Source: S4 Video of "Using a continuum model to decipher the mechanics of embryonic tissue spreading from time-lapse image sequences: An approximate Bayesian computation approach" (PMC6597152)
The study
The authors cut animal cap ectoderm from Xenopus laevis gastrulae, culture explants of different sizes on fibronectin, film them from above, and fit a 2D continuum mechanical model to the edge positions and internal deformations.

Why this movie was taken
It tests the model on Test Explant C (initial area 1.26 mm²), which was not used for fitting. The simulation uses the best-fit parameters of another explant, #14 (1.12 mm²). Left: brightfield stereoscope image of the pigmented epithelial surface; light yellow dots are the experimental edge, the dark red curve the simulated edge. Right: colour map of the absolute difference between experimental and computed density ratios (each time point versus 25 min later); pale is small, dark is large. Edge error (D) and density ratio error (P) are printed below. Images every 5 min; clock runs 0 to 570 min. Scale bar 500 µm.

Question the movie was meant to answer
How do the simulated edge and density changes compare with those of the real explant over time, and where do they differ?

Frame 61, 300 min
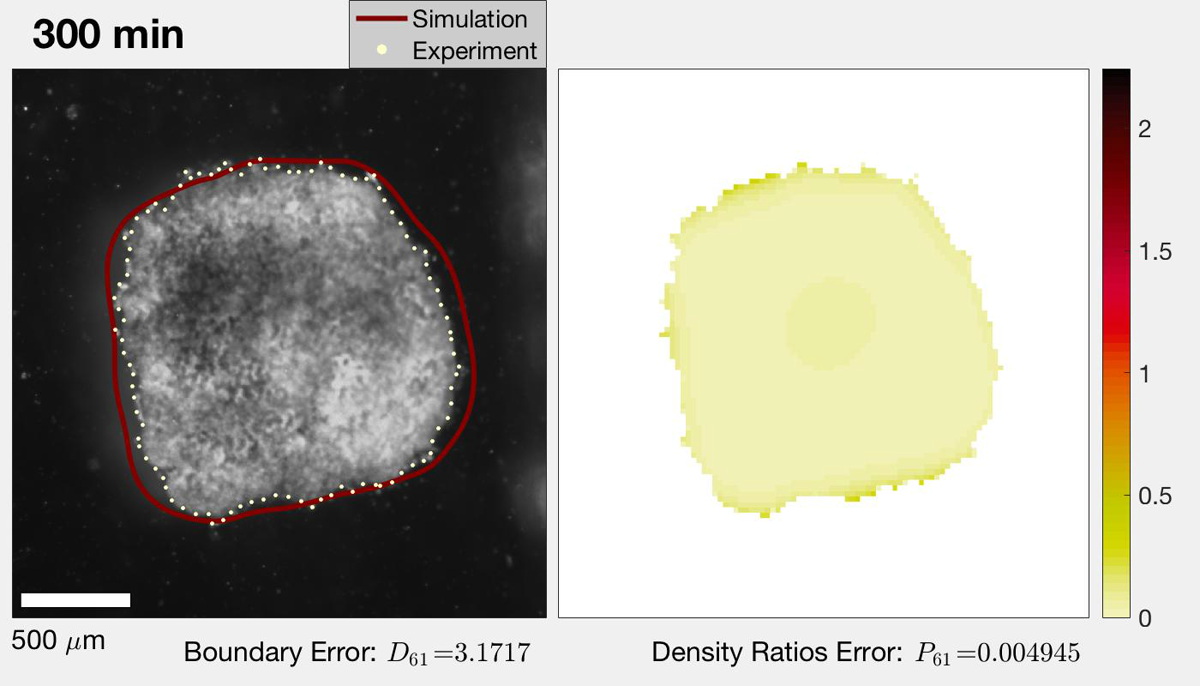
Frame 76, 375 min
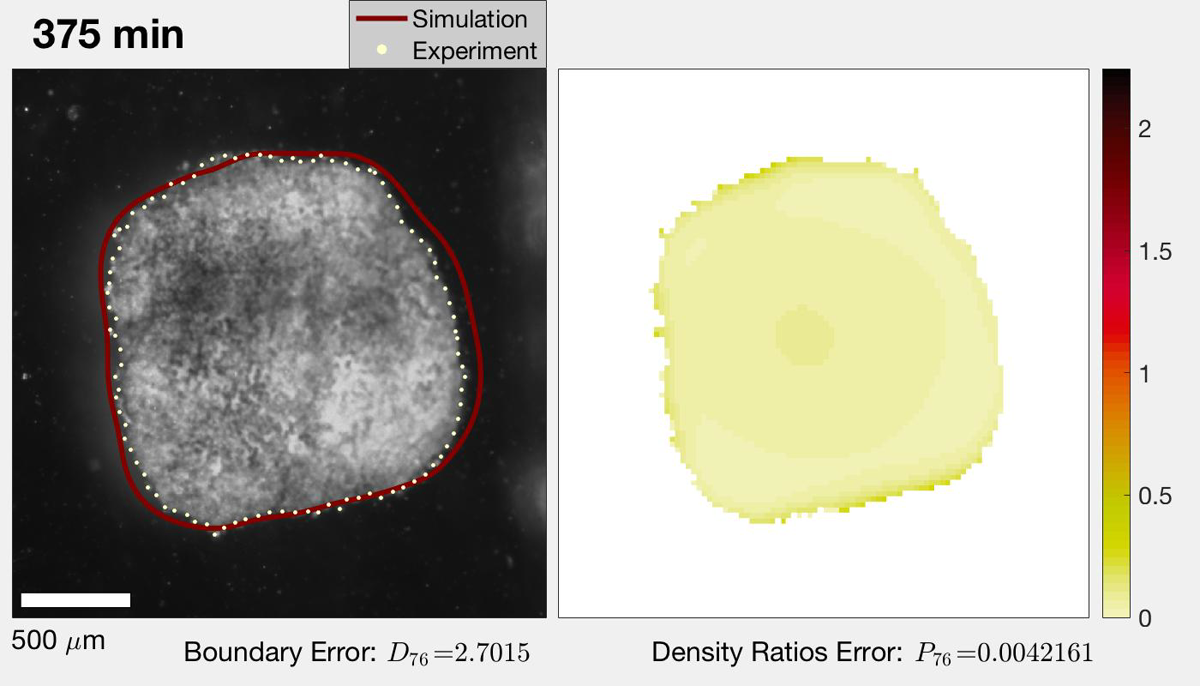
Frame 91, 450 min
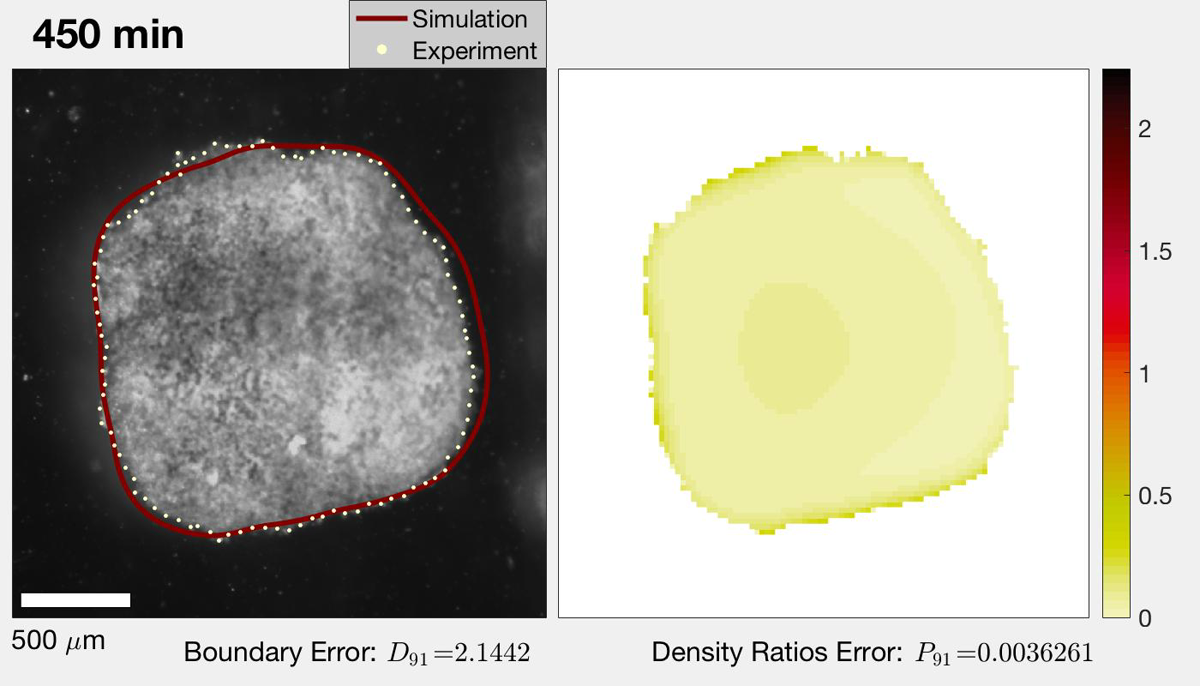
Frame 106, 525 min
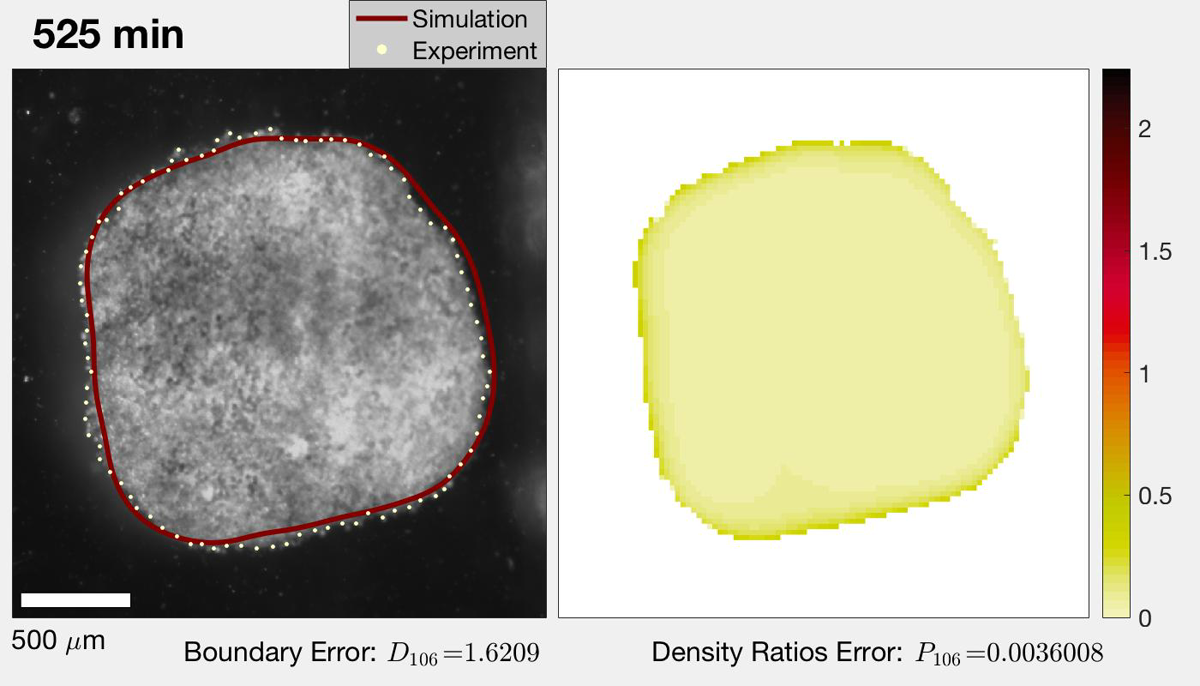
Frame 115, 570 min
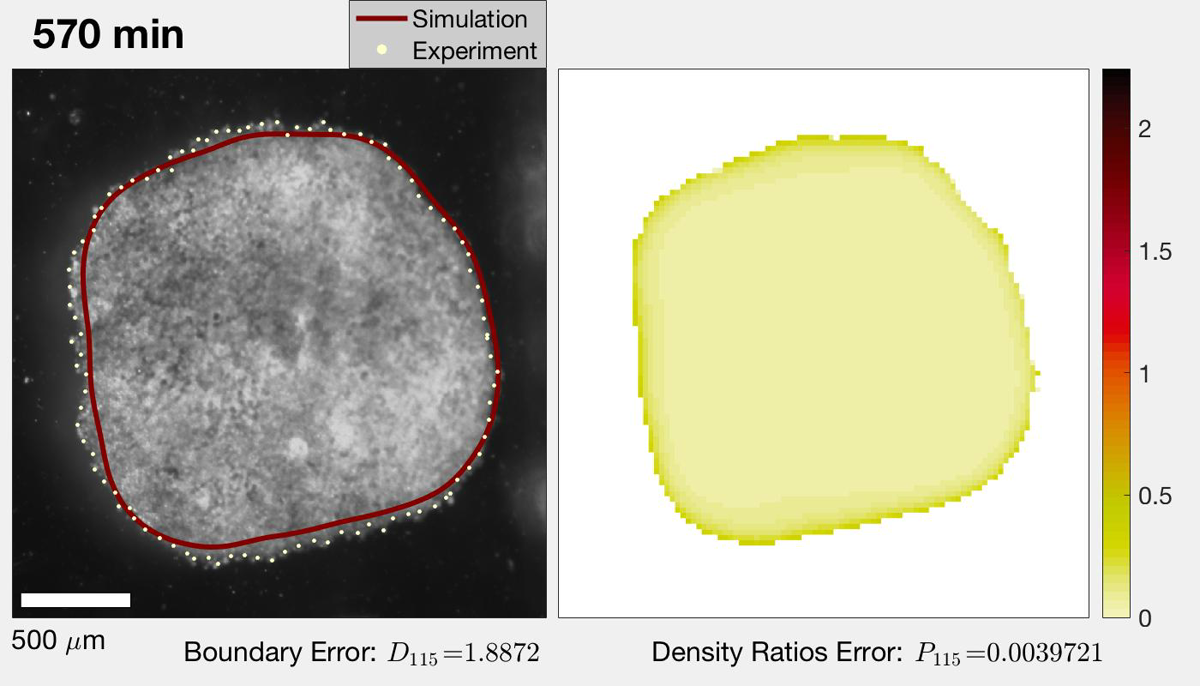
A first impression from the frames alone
Two pale spots move differently: the larger stays almost fixed while the smaller travels outward with the stretching sheet. Seen: the larger spot appears at about 325 min, brightens and becomes lobed near 420-470 min, then turns rounder and more diffuse by 570 min. By eye on the contact sheets it shifts by no more than a few tens of µm from 325 to 570 min, although the lower margin beyond it keeps retreating. The smaller spot, clear from about 375-410 min, moves outward by roughly 150 µm by 570 min. Expected: in a sheet stretching roughly evenly about its centre, the larger spot should have moved outward by about 100 µm. Inference: the larger spot may be adherent or floating debris held in place, a group of deep cells anchored to fibronectin and exposed through the epithelium, or an extrusion site in a locally non-stretching area. The spots therefore may not share one origin, and a local anchor would break the model's uniform drag.

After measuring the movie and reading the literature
Pale spot stays put as tissue slides past
As one piece of frog embryo skin spreads over a dish, one pale spot stays fixed to the dish while the pigmented surface around it slides about 150 µm past, whereas a second, smaller spot is carried along with the tissue; what the fixed spot is made of is not known, and material on the dish is the likeliest answer.

The observation holds, for one pair of spots in one explant. What the fixed spot is remains unidentified, and one test went against the plainest answer.

The stage drifts by about 5 px, so positions were referred to specks on the bare dish. In that frame the large spot moves 11 µm between frames 66 and 115 and the small spot 179 µm. Pigment 110-140 µm from each spot predicts close to the small spot's displacement, but about 150 µm for the large one, which does not follow. The rest of the sheet stretches smoothly and radially.

Following parcels of tissue makes the contrast plain. Over the large spot's site, tissue is bright only while it is there: contrast 52 at frame 85, against 5 before arrival and -6 after leaving. At the small spot, brightness travels with the tissue. A dark patch also crosses the large spot at about tissue speed. So the large spot is not part of the superficial layer. An anchored, non-stretching patch of surface tissue is unlikely, although correlation speeds measured inside the footprint are low, probably because the static outline captures the tracker. The suggested break in uniform drag is not supported. An extrusion site should have been carried along.

The spot follows the stage drift, which favours the dish over a lamp reflection, on only 3 px of movement. It probably lies beneath the sheet, an inference from the dark patch passing in front. Late in the movie moving texture inside it disappears near the brightness ceiling, so an object on top is not excluded.

Dish features do show through these explants in 3 of 5 other movies: a scratch under #17 and small bright spots under D and #14. S3B Fig suggests another in #8. That makes non-living material on the dish the best single reading, about 52%. Against it, contrast in those three controls falls or stays level with spreading, whereas here it climbs from about zero to about 55. Tissue covering the site at the start was not unusually dark, so passing pigment does not explain the absence then; thinning of thick tissue might, but was not tested. Deep cells left attached beneath a sliding surface, about 25%, would fit the slow appearance, but nothing identifies cells.

The paper does not mention either spot; Fig 4C shows the large one without comment. Confocal imaging of both layers and an image of the dish before plating would decide.

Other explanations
1. Deep or yolky cells left attached to fibronectin under the sliding surface, about 25%. For: gradual appearance, about 90 µm size, late rounding. Against: nothing identifies cells; dish features show through in 3 of 5 other movies. Needs confocal, cannot be run here.
2. Object above the sheet or floating, about 10%. Against: dark pigment hides it until about frame 103. For: after about frame 100 moving texture inside is nearly lost (core tilt coherence 0.02; core SD 2.5-8 against 14-15 around). Core brightness is close to the image ceiling, so clipping is possible.
3. Local tissue anchor or non-stretching patch, about 5%. For: correlation speeds inside the footprint are low (0.28-0.49 px/frame; 0.13-0.24 in some columns, low coherence), and the dark patch is at the low end of flank speed. Against: that patch crosses, off-site parcels leave the brightness behind, downstream tissue moves 0.7-0.8 px/frame. Slow values are probably capture by the static outline.
4. Extrusion site or hole carried in the epithelium, about 3%: should travel with the sheet.
5. Lamp reflection, about 5%: should not follow stage drift, but the drift lever is small.

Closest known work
Nearest opened: PMC6597152 (source, opened): same movie, unannotated spot, and dish scratches visible through an explant; says nothing on a static feature or on surface tissue sliding over one.
PMC4865533 (opened, passages only): Xenopus epiboly by radial intercalation of deep cells toward the superficial layer. Same tissue layers; in the passages read, no deep cluster left fixed to the dish beneath a moving epithelium.
Seen only as search results, not opened: PMC9293668 (animal cap cell culture), PMC6994656 (epithelium regeneration on aggregates).
What is left as new: only that in this one explant a fixed spot appears gradually while pigment passes it. Searches found no report, but they match titles and abstracts only.

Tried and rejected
Camera drift: removing it leaves the large spot static. Whole-region phase correlation for drift gave inconsistent results and was replaced by single specks. Local low stretch: against ring tracks and parcel test. Uncovering by dark pigment as the cause of first appearance: not supported in early frames. Static-feature detector on six movies recovers the scratch and this spot, but also flags features near flow centres, so it is a screen only. Dark dot in Explant D at (202,233) moves early, not used. In the parcel test, one of two neighbouring control sites also showed a transient site-only excess (40.3 vs 25.2 and 18.4 at frame 85), so single differences of about 20 are within control range. Half-height edges jitter by several px and were not relied on.

